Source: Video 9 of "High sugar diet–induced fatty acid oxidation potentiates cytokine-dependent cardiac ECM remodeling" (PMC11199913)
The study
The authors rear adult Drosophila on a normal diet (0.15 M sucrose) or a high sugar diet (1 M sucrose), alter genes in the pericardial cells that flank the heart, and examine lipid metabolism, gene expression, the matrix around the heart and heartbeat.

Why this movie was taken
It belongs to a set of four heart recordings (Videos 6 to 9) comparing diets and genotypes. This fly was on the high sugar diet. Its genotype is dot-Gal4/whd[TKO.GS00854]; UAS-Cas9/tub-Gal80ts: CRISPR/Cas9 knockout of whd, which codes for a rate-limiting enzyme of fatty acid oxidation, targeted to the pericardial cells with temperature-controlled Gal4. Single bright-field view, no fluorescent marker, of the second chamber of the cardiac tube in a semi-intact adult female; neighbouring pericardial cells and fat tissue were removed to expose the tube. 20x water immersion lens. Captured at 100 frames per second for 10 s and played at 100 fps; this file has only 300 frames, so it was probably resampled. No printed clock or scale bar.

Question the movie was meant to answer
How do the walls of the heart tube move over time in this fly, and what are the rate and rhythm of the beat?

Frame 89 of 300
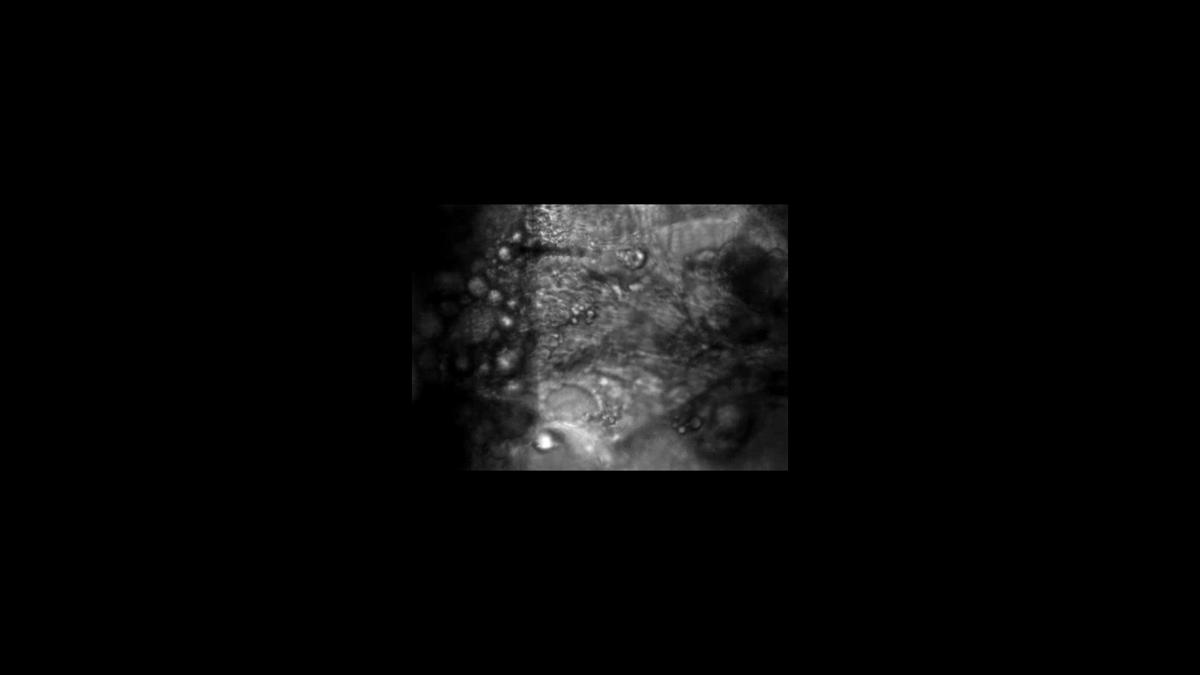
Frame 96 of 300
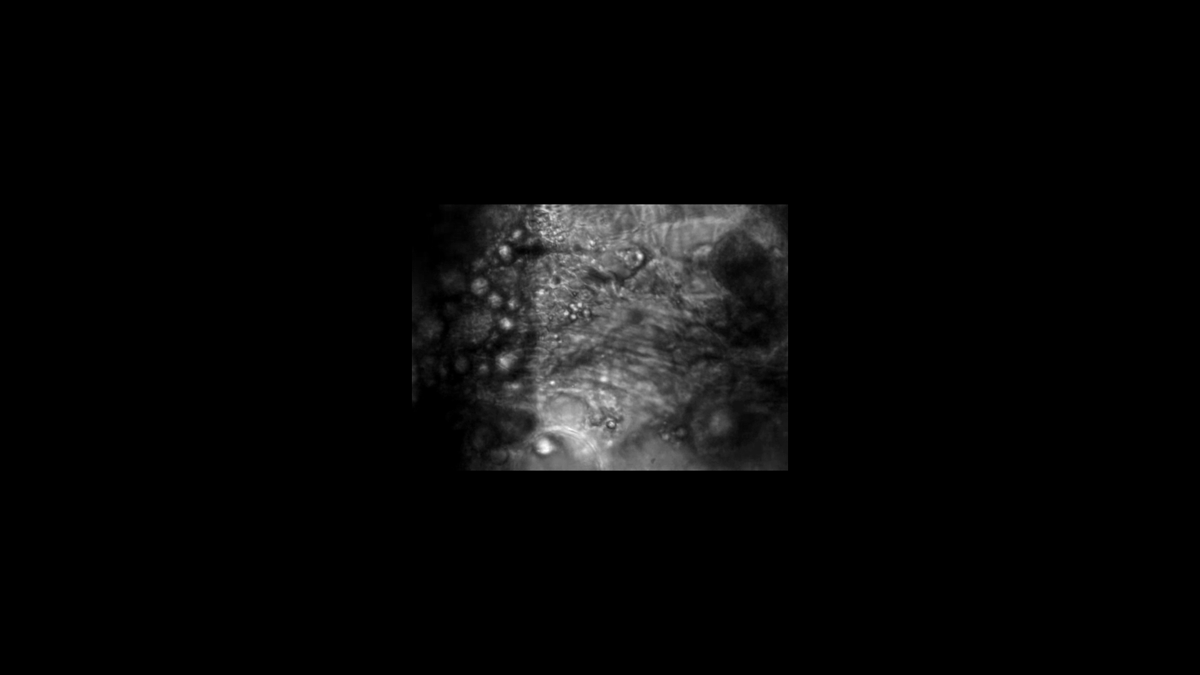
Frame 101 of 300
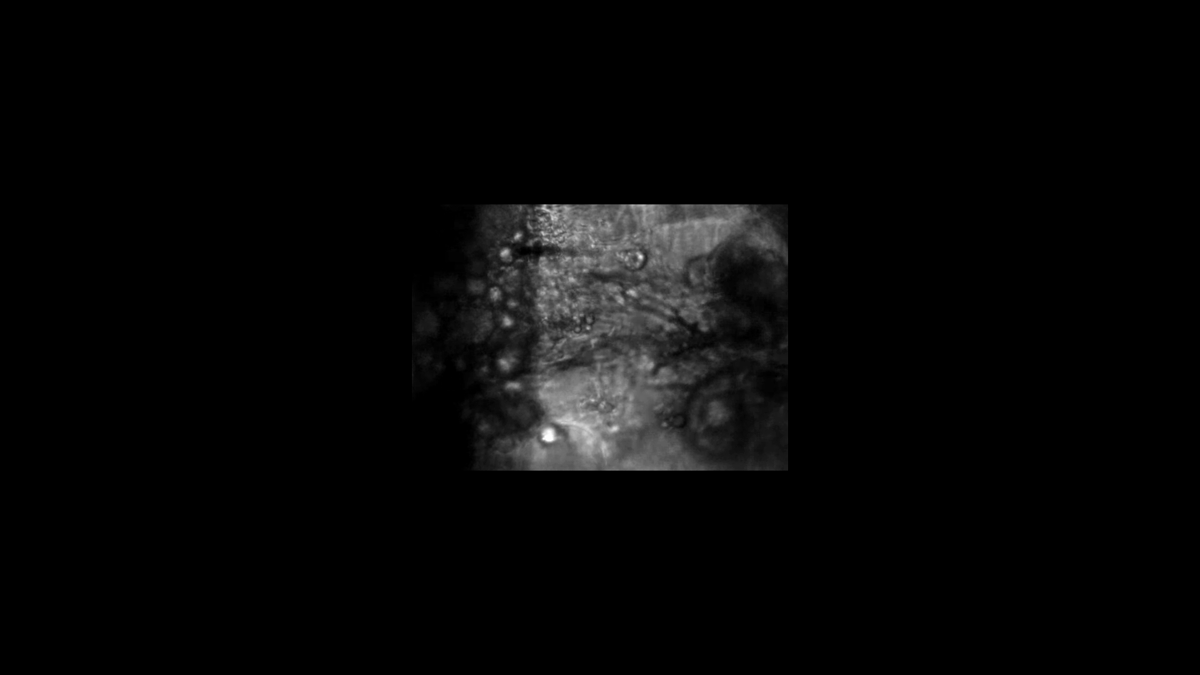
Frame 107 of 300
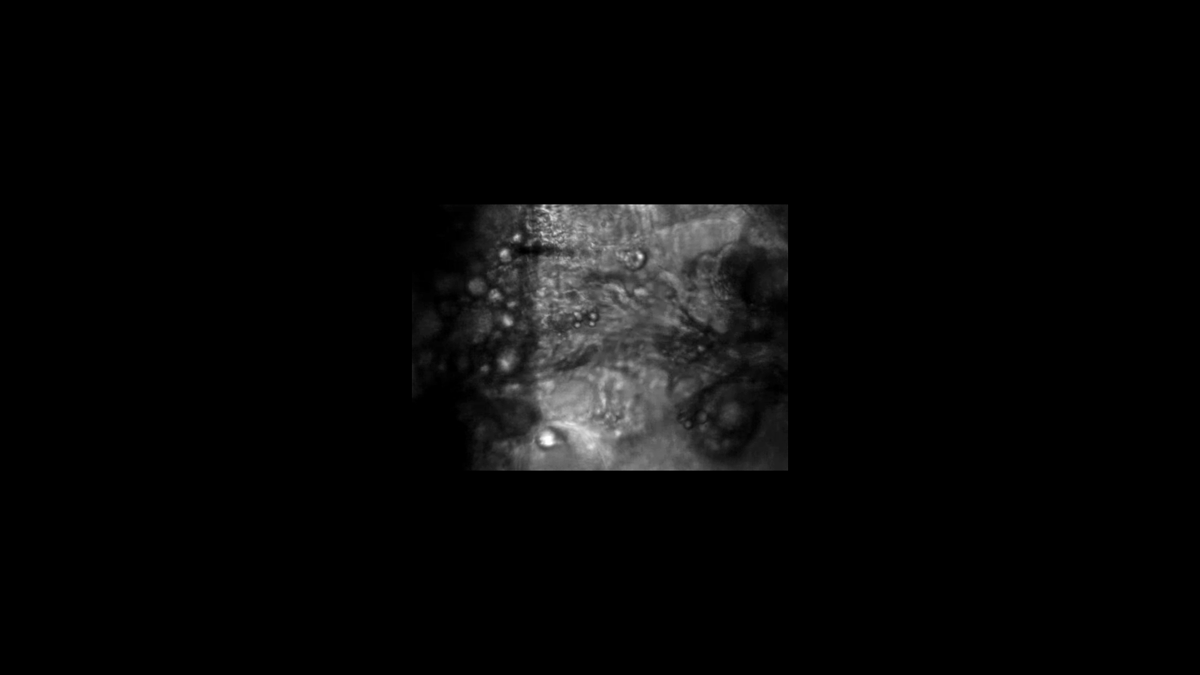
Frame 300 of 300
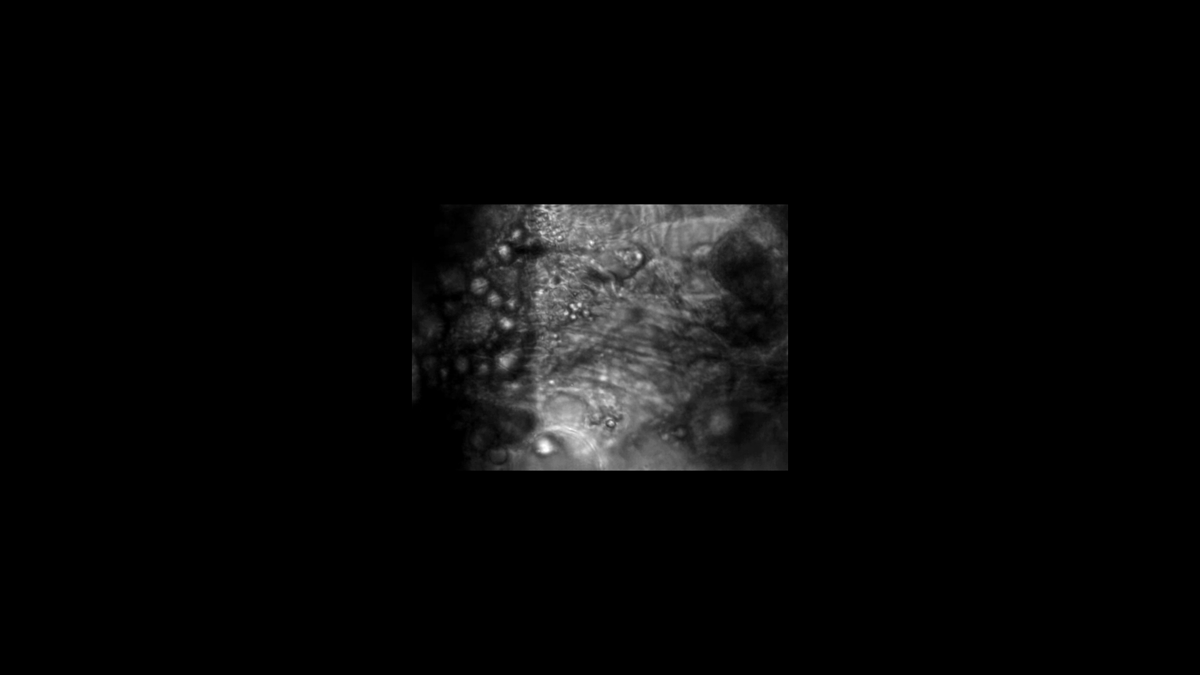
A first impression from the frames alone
Last contraction partly releases, shortens again, then relaxes. Frames: frame 291 shows a partly reopened wall, and the kymograph shows a brief notch inside an unusually wide final contraction. The notes place droplets back near systolic positions by 293 and release by 295. No other beat on the kymograph has a clear notch. Inference: an early afterdepolarisation, a premature beat before full recovery, a second calcium release, or a pull from a neighbouring chamber. It would be a rhythm lapse that beat counting misses, in a fly whose mean rate looks regular.

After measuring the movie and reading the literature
One heartbeat squeezes twice before letting go
In the last of 16 recorded beats, this sugar-fed fly's heart starts to relax, squeezes again part-way and then relaxes; such double beats also occur in two sugar-fed control flies, and this one appears to be visible in the paper's own figure.

What could not be tested comes first: there is no voltage, calcium or original-rate recording, so the cause of this beat is unknown, and there is one fly per movie, so no effect of diet or gene can be shown.

The fly heart is a muscular tube that normally shortens once and relaxes fully per beat. Here 15 of 16 contractions do so. In the last, the walls close by frame 287, lose about a third of their shortening by 291, close again to 0.86 at 293, then relax. It lasts 10.9 frames against 7.0-7.7 in 14 beats; the 11th lasts 9.5 without a clear notch.

It is in the tissue, not the file. The frames are neither copies nor unusual blends, and the left droplet patch hardly moves. After brightness and contrast are normalised, 67% of tiles dip and rise again in this beat against 2-7% in the others. The first reader saw it correctly, though the second shortening is partial and relaxation ends a few frames later than stated.

It is not peculiar to this fly. The same test finds double beats in high-sugar controls V7 (6 of 14) and V4 (1 of 18), and none in the whd RNAi fly V8 (0 of 14) or normal-diet V3 (0 of 18) and V6 (0 of 19). An earlier raw test did score such beats in V3, V6 and V8; those signals vanished when frame brightness, which flickers strongly in V3, was removed. Six of the eight double beats come from one fly, so a diet link is only suggested. Their presence in V7 and V4, with whd intact, argues against whd loss as the cause.

The likeliest reading, inferred, is a fused extra beat. V4 also has two closely coupled separate beats. Whether the second activation is an early afterdepolarisation, a wave from elsewhere or a calcium release cannot be told from wall motion at about 33 ms per frame.

The paper plots this beat, probably: the whd-knockout strip in Fig. 7I has 16 contractions whose intervals, read by eye, match the movie (r = 0.92), and the last is wide and double-marked. The text reports irregular beating and its rescue; I found no mention of double contractions. The printed index would see it weakly (0.063 to 0.081 in my estimate).

Ectopic beats during relaxation are already counted in ageing fly hearts (PMC4087024), and high sugar is known to cause fly arrhythmia (PMC3542070). The finding is real but ordinary.

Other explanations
Within the fused beat, not separable here: early afterdepolarisation (about 45%; double-peaked action potentials are known in sei mutant fly hearts); premature wave from another site (about 35%; V4's coupled beats fit, but tiles rise within 1-2 frames of each other, giving no direction); second calcium release without an action potential (about 15%). Passive pull by a neighbouring chamber or body wall: about 12% overall; 48 of 61 relaxing tiles re-shorten and the droplet patch stays still, but active and passive shortening look alike in one plane. Frame duplicate, blend, splice, brightness flicker or focus shift: <3%. Caused by whd loss: <5%; V7, with whd intact, has more.

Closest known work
PMC4087024 (opened, passages), nearest: counts 'ectopic beats', defined as events during the relaxation phase of a beat or immediately after, rising with age in GCaMP3 fly hearts. Same kind of event; differs in cause studied (age) and in using calcium. PMC5459509 (opened, passages): double-peaked action potentials read as early afterdepolarisations in sei mutant fly hearts; bursts match wall movements 1:1. Differs: channel mutants, voltage. PMC3542070 (opened, passages): 1 M sucrose raises the arrhythmia index; fibrillations at six weeks worsen; no passage found on double contractions. PMC3573324 (abstract only): fibrosis, oxidative stress and early afterdepolarisations in mammals. Left as new: only that one such beat persists in a fly shown as a rescue, unremarked.

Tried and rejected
My own earlier readings corrected: (1) V8's shallow double beats (prominence 0.14 and 0.06) fall to 0.01 or less after brightness normalisation and are withdrawn. (2) Raw tests went against absence on normal diet: in the short phase, which is systole by eye in V6 and probably V3, 13 of 18 V3 beats and 3 of 19 V6 beats reached 0.15. Global brightness flickers there (V3's first systole 82, 92, 80, 93), and both fall to 0 once normalised, while V7, V4 and the main event stay. Not resolved: wave direction. Two of four registration patches failed. A margin kymograph for V7 and the main movie came out blank. Claim that beat counting misses it: count and onset intervals do (SD/median 0.050), but contraction ends give 0.081 with it and 0.063 without; SOHA was not run.

